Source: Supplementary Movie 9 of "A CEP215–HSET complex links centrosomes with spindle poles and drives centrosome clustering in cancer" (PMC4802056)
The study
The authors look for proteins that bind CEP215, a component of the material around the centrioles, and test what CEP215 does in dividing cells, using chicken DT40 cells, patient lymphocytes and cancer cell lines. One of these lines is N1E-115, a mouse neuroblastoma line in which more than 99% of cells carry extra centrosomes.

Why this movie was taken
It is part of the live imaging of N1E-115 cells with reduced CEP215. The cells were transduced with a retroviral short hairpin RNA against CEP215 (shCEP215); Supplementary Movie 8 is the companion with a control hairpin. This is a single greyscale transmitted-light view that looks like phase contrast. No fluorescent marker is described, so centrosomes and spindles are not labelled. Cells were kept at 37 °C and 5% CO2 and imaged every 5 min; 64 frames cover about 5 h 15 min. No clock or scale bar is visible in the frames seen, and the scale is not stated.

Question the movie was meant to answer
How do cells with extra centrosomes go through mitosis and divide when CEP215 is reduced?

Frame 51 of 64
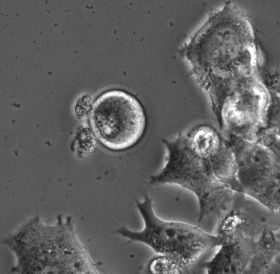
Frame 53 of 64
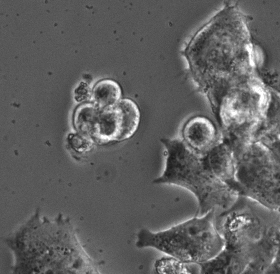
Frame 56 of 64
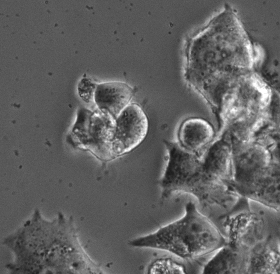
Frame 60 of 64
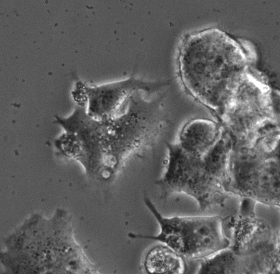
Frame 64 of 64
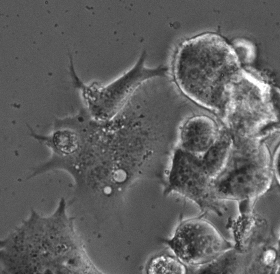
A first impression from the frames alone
Four-lobed cleavage appears to collapse: a vesicle-packed central lobe loses its border and its vesicles mark the lost furrows. Seen: about four lobes at frame 53; by frame 55 the central lobe is filled with bright vesicles and its sharp outline is softening; by frames 58-60 left, central and right lobes look like one sheet, with vesicles roughly along the former boundaries, while the upper domain keeps a sharp border. Known: furrows between poles without a robust central spindle often regress. Inference: a multipolar cleavage may be resolving into only two products. The central lobe could be a fragment with cytoplasm and organelles but few chromosomes, which rejoins the others. This means lobe count at cleavage would overestimate daughter number.

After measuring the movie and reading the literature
Four-way cell division ends as two masses
One mouse tumour cell with reduced CEP215 pinched into four lobes, but within about 35-45 minutes three of them looked like one flat sheet and only one stayed clearly separate; whether they truly rejoined cannot be told without a membrane marker, and such re-merging has been filmed before in other cells.

The decisive tests, membrane continuity and DNA content, cannot be run: nothing in this movie is labelled. What follows concerns appearance, in one cell.

That neuroblastoma cell, with lowered CEP215, stays round for over two hours and cleaves between frames 51 and 53 into four bright-rimmed lobes. The described sequence is real. The central lobe loses its rim within one or two frames and is gone at 57. Left and right lobes remain as dark areas with vesicles between them until about 59, then a single thin sheet spreads.

Contrast along the brightest path between left and right lobes falls from 53.7 at frame 53 to about 11 at 62-64, inside the 8.6-18.6 found within the same cell before mitosis. The upper lobe's border stays at 24.9-48.9 in the same frames. Four box choices agree at 62-64 but scatter widely at 58-61, so the moment of loss is uncertain.

Several results speak against a strong reading. The thin tail of the upper border, a fairer thickness comparison, scores only 17.3-25.3, partly within the no-border range, so an existing thin border could nearly vanish. In the one other movie long enough to judge, a tripolar DT40 division, three products stay separate for 75 minutes, though that cell type does not flatten. In Figure 8b a CEP215-depleted breast cancer cell still has separate lobes 20 minutes after cleavage. A second multilobed cell in the same field is ambiguous. The count is 1 of 2 cells with the appearance and 0 of 2 with proven fusion.

The vesicles need correcting too. They end in a strip between the former lobes (small counts), but the cluster already exists in the rounded mother cell and the central lobe is dark inside at frame 53. A chromosome-poor, vesicle-packed fragment is therefore not supported.

Furrow regression leaving two products remains the likeliest account for this cell, at about 55%; flat daughters with an invisible contact are about 35%. Neither cause nor dependence on CEP215 was tested: the control movie ends within about ten minutes of cleavage.

The source paper counts multipolar anaphases and does not follow daughters; Figures 7 and 8, Supplementary Figure 9 and the supplement captions show none. The phenomenon is already in print: in asbestos-treated HK2 cells four nascent daughters merged into two in telophase. That lobe count may overstate daughter number is a fair caution, not a challenge to Figure 7c, which reports anaphases.

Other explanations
1. Flat or overlapping daughters whose contact is invisible in phase contrast. For: border fades as the sheet thins; thin upper tail only 17-25, partly inside the no-border range. Against: no line reappears up to frame 64, and the tail is still above left|right at 62-64. About 35%.
2. The central lobe was a bleb or bulge over the others, so the outcome is three lobes of which two join. For: it overlaps them and loses its rim in 5-10 min. Against: size and dark interior like the other lobes at 53. About 40% for the central lobe alone; compatible with the main explanation or rival 1.
3. Chromosome-poor central fragment: no DNA label, cannot tell. The vesicle cluster predates cleavage, so it is not evidence.
4. Dying cell: clear vacuoles at 60-64; against, it spreads and does not shrink or fragment. About 7%.
5. Focus or splicing artefact: neighbouring edges stay sharp and frames differ. Below 3%.

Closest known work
Nearest, opened: PMC3071733, GFP-tubulin time-lapse of chrysotile-treated HK2 cells; a cell 'entered anaphase generating four daughter cells; however, the cells merged during telophase and formed only two daughter cells' (Fig. 6E caption), and two of three daughters also fused. Same: four to two. Differs: asbestos fibres, cell line, microtubules labelled and midbodies seen. Left as new here: only the cell line and CEP215 knockdown, in one cell, and the vesicle strip; no new principle.
PMC6721694 (opened at keywords): heat-stressed cancer cells, cytokinesis failure and fusion of cell pairs giving polyploidy.
PMC4891019 (abstract opening only): cytokinesis regression after chrysotile.
PMC2289843 (abstract opening only): DNA distribution after multipolar cancer mitoses; not checked for fusion.
PMC4802056 (source, opened): anaphase counts, no daughter fate.

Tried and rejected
Whole-cell puncta detection: dominated by halo edges. Nuclei in the sheet: none outlined with confidence, so multinucleation is not claimed. Second multilobed cell as replicate: left|right path falls from 37.6 (frame 36) to 13.1 (56) and 5.0 (60), but in some frames the path slips to the wrong edge (30.4 at 64), and a fixed box jumps between 1.7 and 42.3 after frame 48; a notch persists by eye. Not counted as a repeat. Control movie: too short. A thickness-matched flat-flat contact in the control movie was looked for; not measured. Search for CEP215 and cytokinesis failure: no direct report in the titles and openings returned.

